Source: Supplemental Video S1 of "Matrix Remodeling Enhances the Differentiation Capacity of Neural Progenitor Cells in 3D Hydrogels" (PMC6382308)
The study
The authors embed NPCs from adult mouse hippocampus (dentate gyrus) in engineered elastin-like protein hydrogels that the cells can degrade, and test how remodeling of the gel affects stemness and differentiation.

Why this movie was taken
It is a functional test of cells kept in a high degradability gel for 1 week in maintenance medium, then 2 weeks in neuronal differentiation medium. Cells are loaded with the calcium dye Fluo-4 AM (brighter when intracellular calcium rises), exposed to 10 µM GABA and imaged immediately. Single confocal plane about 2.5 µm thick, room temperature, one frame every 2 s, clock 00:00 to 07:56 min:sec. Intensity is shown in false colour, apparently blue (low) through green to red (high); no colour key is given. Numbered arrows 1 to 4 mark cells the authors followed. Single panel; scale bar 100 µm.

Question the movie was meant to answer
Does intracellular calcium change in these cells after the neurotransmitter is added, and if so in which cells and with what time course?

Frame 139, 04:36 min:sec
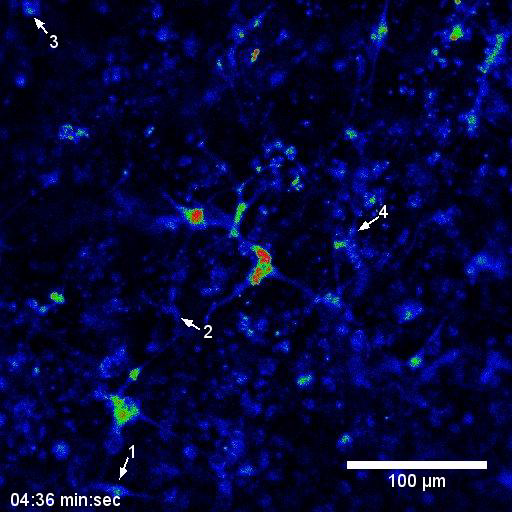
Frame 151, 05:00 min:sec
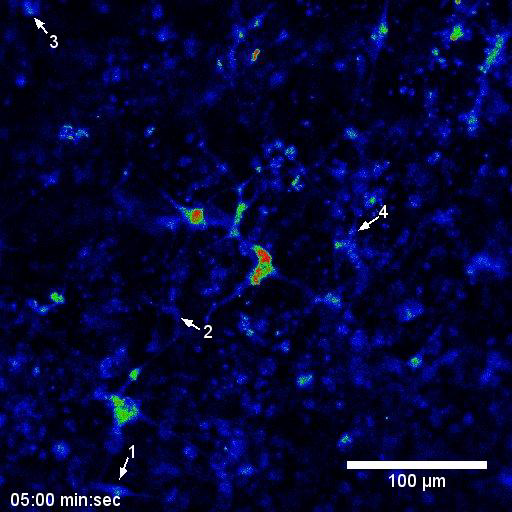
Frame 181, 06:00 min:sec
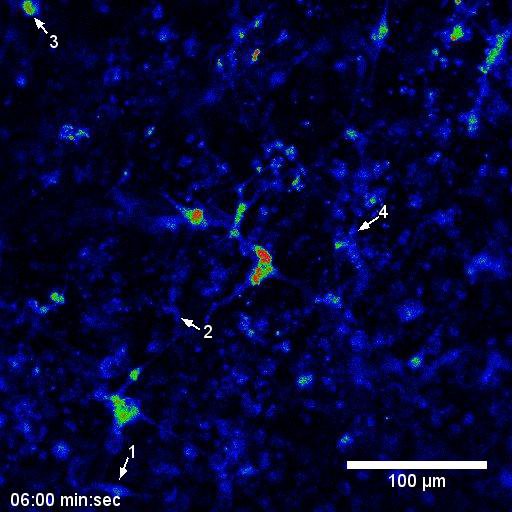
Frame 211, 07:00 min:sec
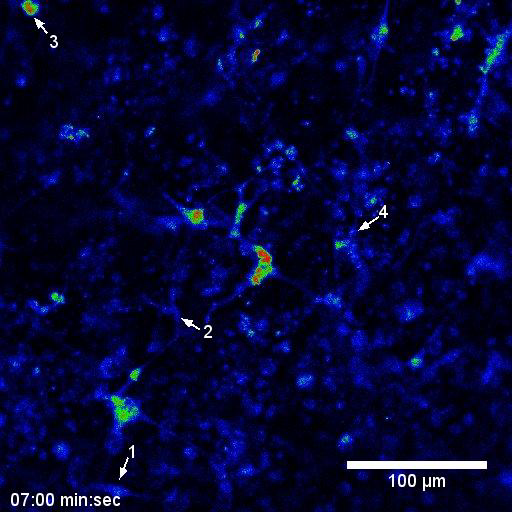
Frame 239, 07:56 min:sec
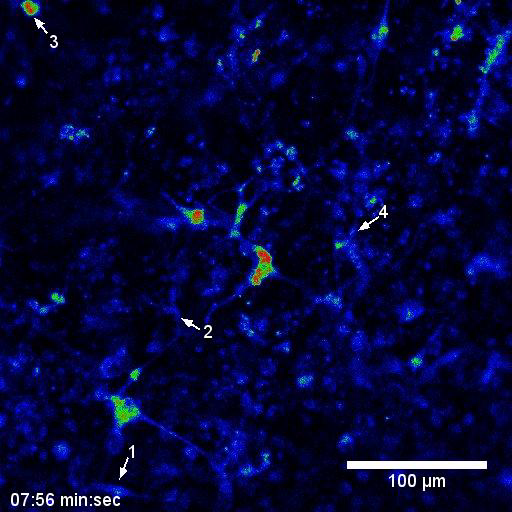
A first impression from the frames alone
Cell 3 switches to a high-calcium state and does not recover. Seen: Fluo-4 is low until about 05:12, climbs for over a minute to a display level like that of the brightest central somata, and holds to the end, while nearby bodies stay steady. Known: brief GABA-A depolarization should not hold calcium up for this long, because the receptors desensitize and pumps clear calcium. Inference: lasting entry (L-type or store-operated), continuing store release, or loss of calcium control. The steady central somata could be cells that made the same switch before imaging began, so bright and dim cells may be two states of one process rather than two loading levels.

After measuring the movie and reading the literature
One cell's calcium rises late and stays high
About five minutes after GABA, one marked cell at the edge of the field raised its calcium signal over about a minute and kept it high for the minute and a half left in the movie, a sustained response that the source paper already plots and names.

What cannot be decided comes first. One cell was seen to do this, in one field, without a death dye, blocker, washout or z-stack, so its cause and even its link to GABA are untested.

The finding concerns a rounded cell at the top edge of a 3D culture of neurons grown from adult mouse hippocampal progenitors. About five minutes after GABA its calcium dye brightened and stayed bright. It is 1 of the 4 marked cells and the only clear case among 259 bright bodies in the field.

The event is real. On an approximate intensity scale made from the false colour, cell 3 goes from about 44 to about 97, with noise of about 1.4, taking about 56 s from 10 to 90%. The same conversion reproduces the published traces of cells 1, 2 and 4. Movement is a poor explanation for the step, because the field shifts by less than a third of a pixel during the rise and tissue next to the cell does not change. The slow ramp before it is less secure: dim neighbours show 14-24% of ramp against 28% in cell 3.

Several measurements go against the first reading. The plateau was watched for only about 95 s, so 'does not recover' is too strong. The field is not steady: a strip about 330 um away brightens at nearly the same time and falls back only partly, and bright somata decline. Bright somata are also present at the start of the untreated movie, and two followed there fall to 0.63 and 0.81, which weakens the idea that they are cells that have already switched.

Other movies support a link with transmitter only weakly. In glutamate, 2 of 298 bodies show a held rise, late and with little follow-up. In the untreated movie 0 of 351 do, although one makes a small late step below threshold. These counts do not separate the conditions.

A late, held rise in a single cell resembles delayed calcium deregulation, known for excitotoxic glutamate, but fits lasting calcium entry in a living neuron equally well. The paper reports good viability in its gels, not in this cell. GABA at this dose has been reported to lower calcium in very young granule cells.

The paper already contains the observation: it lists sustained increases as a response type and plots this cell with the same ramp, rise and plateau. Whether such a cell is responding or failing stays open. Nothing in the observation is new.

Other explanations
1. Body moving into the 2.5 um plane. About 5% for the step. For: whole-field drift and an early ramp shared with dim neighbours. Against: drift has almost stopped by the rise and nothing beside the cell changes. It may explain much of the early ramp.

2. Display scaling, bleaching or spliced frames. Under 2%. Other bodies in the same frames stay level or fall.

3. Event unrelated to GABA. About 15-20%, not excludable. For: long delay, one cell, a small late step in the untreated movie, counts that do not differ statistically. Against: no held rise of comparable size in 351 untreated bodies, from one field.

4. Bright central somata as cells that switched earlier (first reader's idea). About 10%. The needed ratiometric test cannot be run. For: same display level. Against: bright somata are present at the start of the untreated movie, where two followed fall to 0.63 and 0.81 of their start, so brightness does not need GABA and is not always held; they are large cells with processes, unlike rounded cell 3. Different dye loading is the simpler reading.

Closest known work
Nearest: PMC6382308 (opened): the same cell and event, plotted and named as a sustained increase. Left as new: nothing in the observation; only its cause is open.

PMC9313431 (opened at passages): delayed calcium deregulation in rat cortical neurons after 100 uM glutamate; stochastic timing in single cells, coincident with sustained mitochondrial depolarization. Same: late, cell by cell. Differs: excitotoxic glutamate, cortical culture.

PMC7084234 (opened at passages): 10 uM GABA lowers calcium in very immature granule cells of adult rat dentate gyrus. Same: GABA dose, region of origin, Fluo-4. Differs: opposite sign, patch-clamped cells.

PMC3158756 (opened, beginning only): a GABA-A agonist raises calcium in immature cultured hippocampal neurons; no late held switch in the part seen.

PMC6769071, PMC7206133 (search abstracts only): delayed calcium deregulation under glutamate.

PMC3285205 (search abstract only): asks whether GABA can act as a neurotoxin in stem-cell-derived neurons.

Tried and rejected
Whole-field drift first looked near zero because fixed arrows were included; regional estimates gave 2-3.5 px. Half-maximum area of cell 3 was spoiled by arrow pixels and not used. The tile scan without registration flagged drifting bodies, so it was repeated on registered blocks: 14 peaks passed in the GABA movie, of which 12 sit on or beside arrows, numbers, scale bar or clock, by position; cell 3 is clear (+168%), and one (129,148) is at threshold (+25%) and not counted. The upper-right strip lies just at the cut-off (0.70 held, +34%) and was read as mostly transient; this is a judgement. Literature searches did not return the collagen-gel papers cited as references 13 and 14, so those were not read.

